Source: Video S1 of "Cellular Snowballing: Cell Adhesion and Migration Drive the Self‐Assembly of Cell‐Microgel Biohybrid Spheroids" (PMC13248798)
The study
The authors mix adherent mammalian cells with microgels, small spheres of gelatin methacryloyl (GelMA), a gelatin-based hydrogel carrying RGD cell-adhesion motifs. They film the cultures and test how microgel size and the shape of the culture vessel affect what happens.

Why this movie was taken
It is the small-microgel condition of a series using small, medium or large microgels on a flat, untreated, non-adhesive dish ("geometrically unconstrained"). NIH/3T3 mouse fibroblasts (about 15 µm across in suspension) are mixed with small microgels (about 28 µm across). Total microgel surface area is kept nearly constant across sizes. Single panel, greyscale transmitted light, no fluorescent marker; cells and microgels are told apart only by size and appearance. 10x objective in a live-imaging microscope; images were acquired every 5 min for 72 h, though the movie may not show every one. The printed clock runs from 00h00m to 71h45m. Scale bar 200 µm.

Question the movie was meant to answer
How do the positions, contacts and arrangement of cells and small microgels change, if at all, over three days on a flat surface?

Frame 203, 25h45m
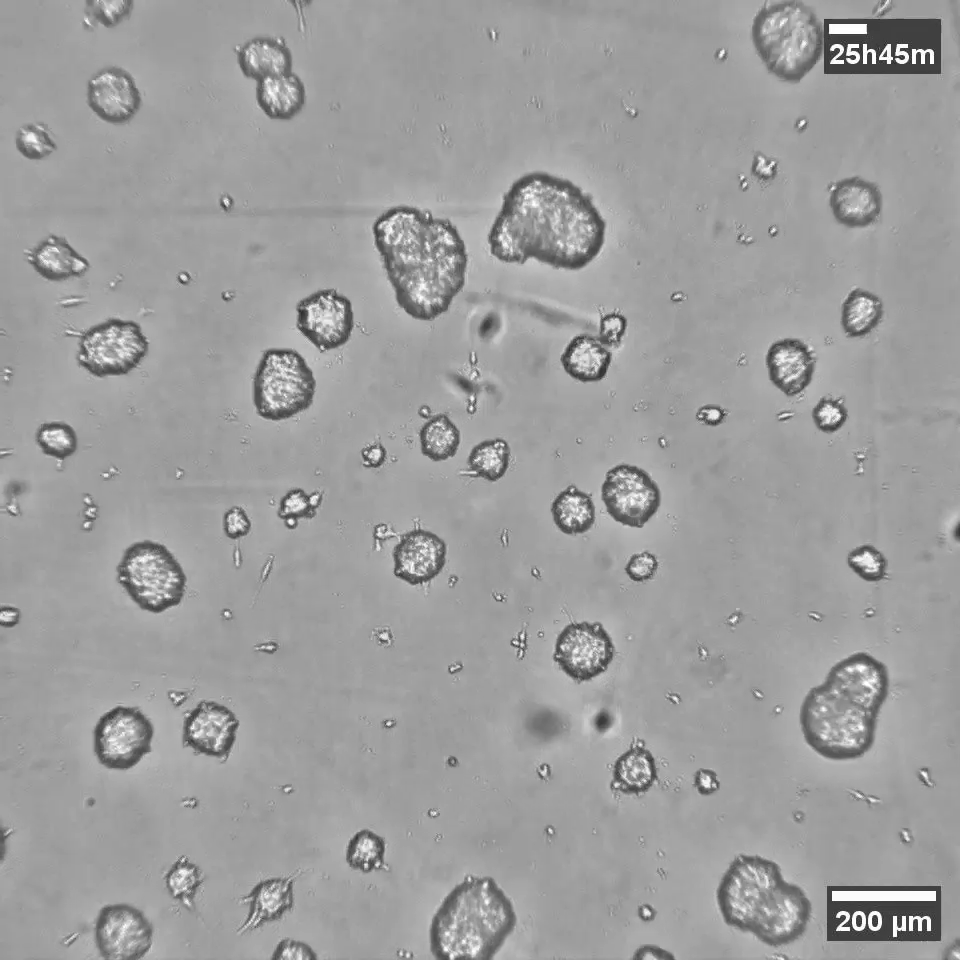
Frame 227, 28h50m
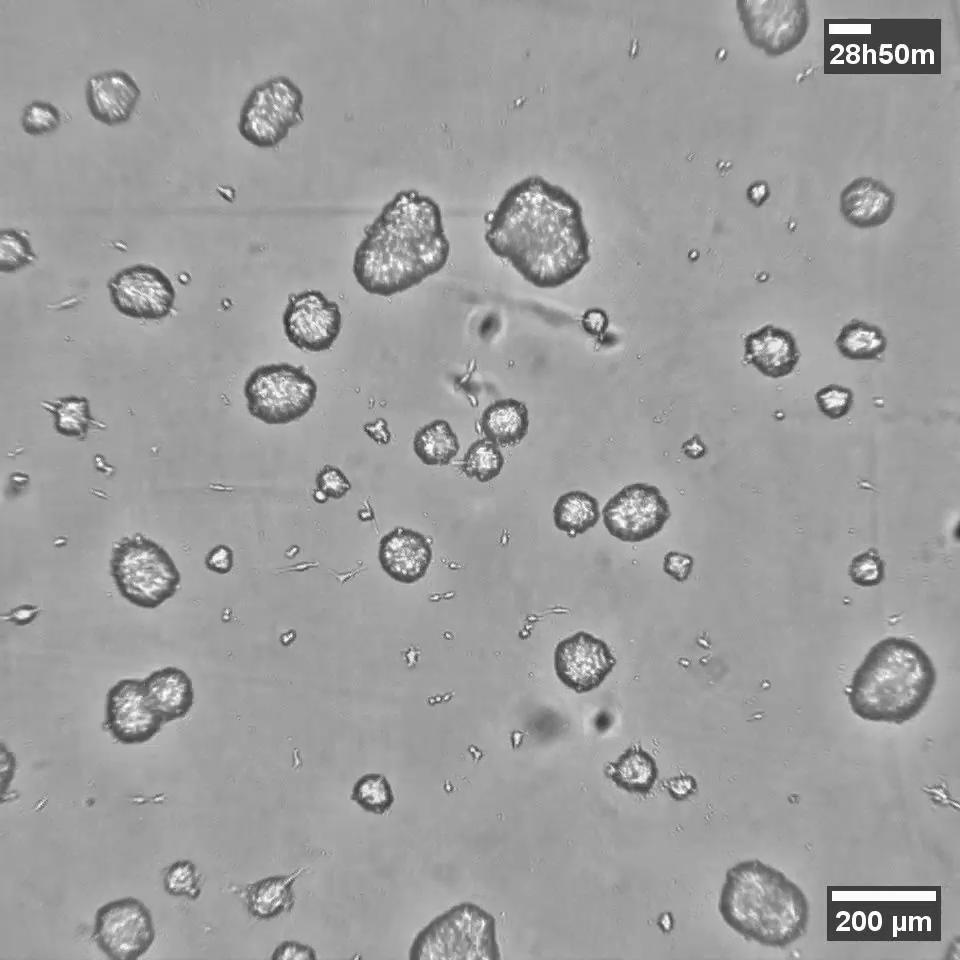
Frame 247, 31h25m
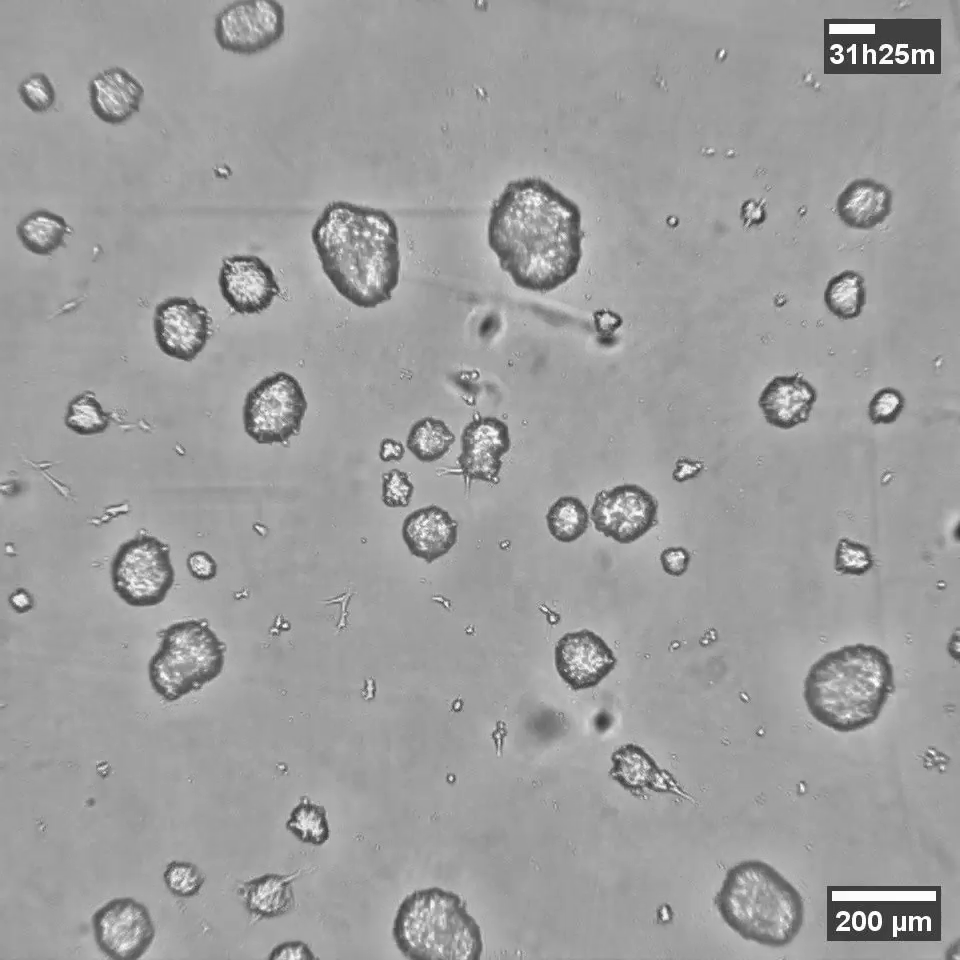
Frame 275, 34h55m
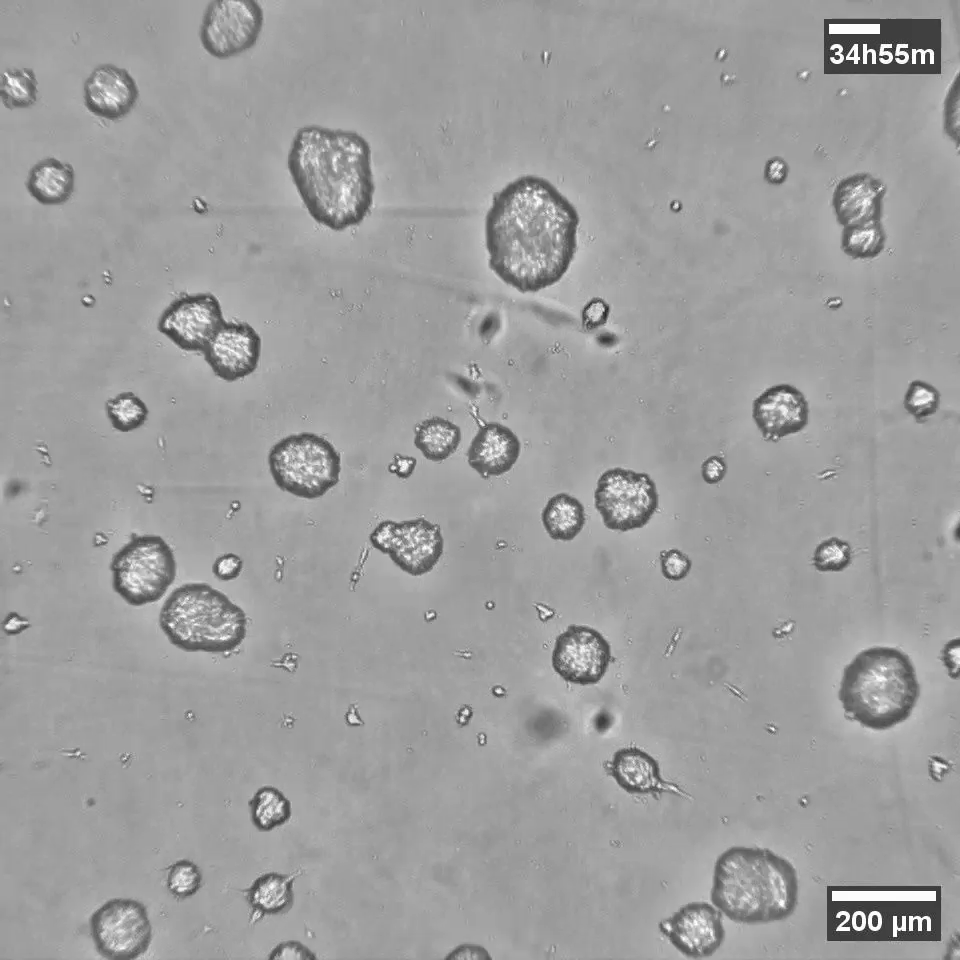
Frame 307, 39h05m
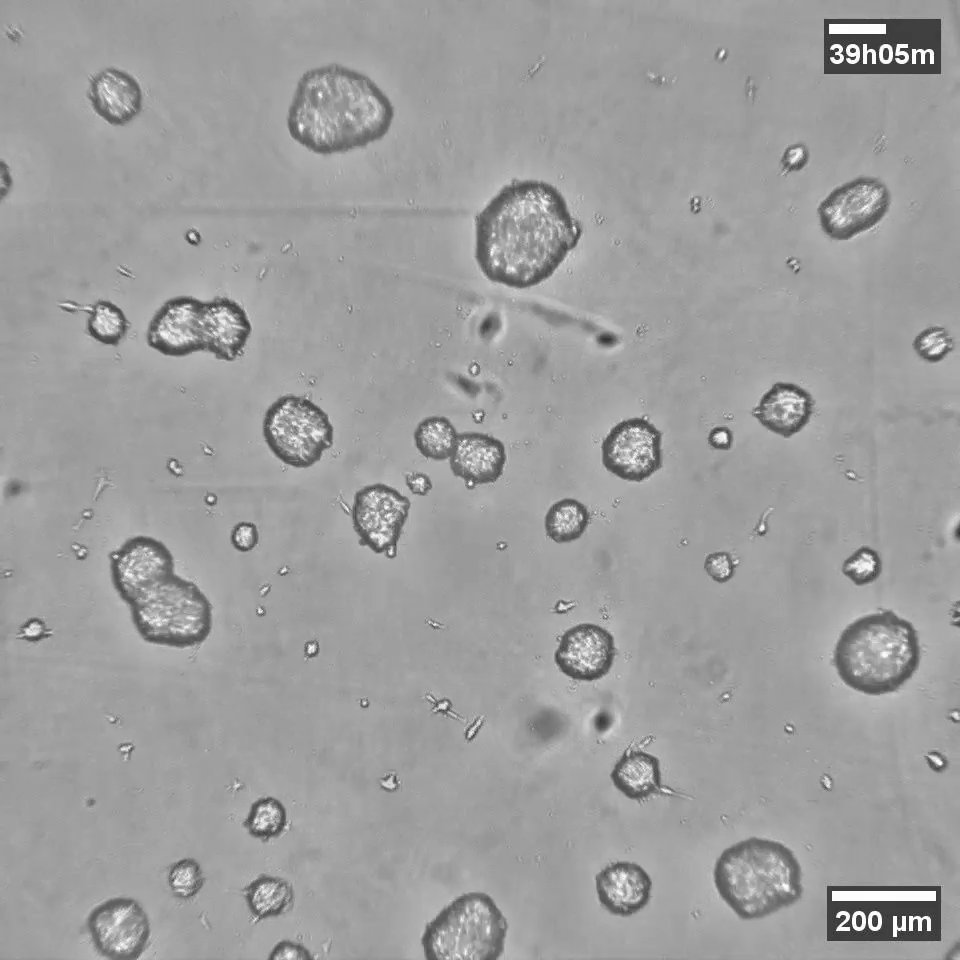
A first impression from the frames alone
One aggregate repeatedly meets the same neighbour and never fuses, although that neighbour later fuses elsewhere. Seen: the two lie almost edge to edge at 25h45m-34h55m. They close up again near 43h00m and again around 53h15m-53h45m, and each time they part. The mobile partner later joins a different aggregate (about 65h55m) and stays joined through a quarter-turn and a third capture, so it can fuse. The stationary one is still single at 71h45m. Inference: non-fusion may belong to this aggregate's surface (matrix coat, few free cadherins, quiescent or dying rim cells, unusual bead-to-cell ratio) and not to a lack of encounters. If so, aggregates would differ in fusion competence. Identity between sampled frames is inferred, and true contact cannot be proven.

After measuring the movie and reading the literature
Cell-bead clumps can touch and part
One nearly stationary clump of cells and gel beads met the same neighbour on four close visits without joining it, but the visits were short and four other pairs in the same movie also came close and parted, one of which later fused, so this does not show that the clump is unable to fuse.

Three things could not be tested: true contact, the surface of the aggregate, and a second movie. What follows rests on one movie.

The first reader saw a small aggregate right of centre that repeatedly met one larger neighbour and never fused. Tracking confirms it. The small body A is followed from frame 110 to 561, single throughout; its partner B is one body from frame 150 until it merges elsewhere. Their gap falls to 6 µm or less on four visits, at frames 226-228, 247-248, 269-273 and 419-426; the 43 h approach stops near 12 µm. Most visits leave a thin bright slit, and only frames 421-423 show clearly merged dark rims. The 'edge to edge' hours were mostly a near miss. B then joins another aggregate at frames 513-514 and stays joined.

Is A unable to fuse? The same measurement on every sizeable pair recovered fourteen contacts that held, so it can detect fusion. It also found six of twenty non-A contacts that came apart, in four of seventeen pairs. One pair parted and fused about three hours later. Another, 7 and 12, touched three times without fusing; 7 then fused with a different partner, while the mobile aggregate 12 tracks as a single body to the end. Refusing one partner and fusing with another is therefore not peculiar to this pair, and low mobility alone does not prevent fusion: aggregate 120, less motile than A, fused.

Evidence against this reading: A failed four of four, against fourteen successes in twenty elsewhere (p = 0.02; p = 0.08 for optically closed contacts only). The pair was selected because it failed and its visits are not independent, but pair 7-12 gives a similar value, so some pairs may really stick less. Aggregate A's thin processes late in the movie speak against a dead rim.

My inference is that contact is reversible until some durable bridge forms; the bridge was not seen and 'short contacts fail' is partly circular. The paper says aggregates merge upon contact at much slower rates after a day and end oscillating in isolation. The passages read and Fig. 2 do not report failed contacts; the supplement and Fig. 3 were not opened. Coat-dependent refusal is known in ovarian spheroids but is untested here. The cells-only movie had too few spheroids and the medium-microgel movie was seen only as stills. What remains is a modest tally: in this movie, contact did not always lead to merging.

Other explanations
1. A has a fusion-refusing surface (matrix coat, few cadherins, odd bead ratio). For: 0 of 4 close visits; a coat blocks coalescence in ovarian spheroids (PMC8358442). Against: B was the only tested partner, with one clear contact; mobile aggregate 12 has the same kind of record. No test possible here. About 17%.
2. Immobility prevents A from following a departing partner. For: A is among the five least motile of 14 bodies ranked. Against: the even less motile aggregate 120 fused and slow aggregate 25 joined; but mobile 12 failed too. About 8% as main cause.
3. Quiescent or dying rim. Against: A extends processes, area down only 7%; no viability dye. About 5%.
4. They never truly touched (height or halo). Cannot be excluded in transmitted light; slits remain at most visits. It would also remove the evidence for incompetence and overlaps with the best explanation.
5. Identity swap: excluded by tracking.

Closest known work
Nearest opened: PMC13248798 (source): same movie, slow merging and size arrest; in the parts read it does not score contacts that fail.
PMC8358442 (opened, passages): mature coated ovarian-cancer spheroids do not coalesce, early ones do; same idea of fusion competence, but different cells, no microgels, and populations rather than repeated encounters of one pair.
Not opened, abstracts only: PMC7387529 (spheroid fusion depends on structure and mechanics); PMC11089502 (colloid aggregation with a sticking probability per contact).
Left as new: only the per-contact tally in one movie (6 of 20 parted). Three searches found no such tally for cell-microgel aggregates.

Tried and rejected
First segmentation included halos and merged neighbours; replaced by dark-rim segmentation with watershed. An early B track jumped to another aggregate before frame 192; corrected with an area gate. Drift check on debris unusable because aggregates entered the window. Aggregate 2 was dropped as an immobility control because its fusion precedes the window in which its motility was measured. Cells-only movie rejected as a control (too few bodies). Pair survey covers bodies over 700 px from frame 150 on only; broken tracks may hide contacts.

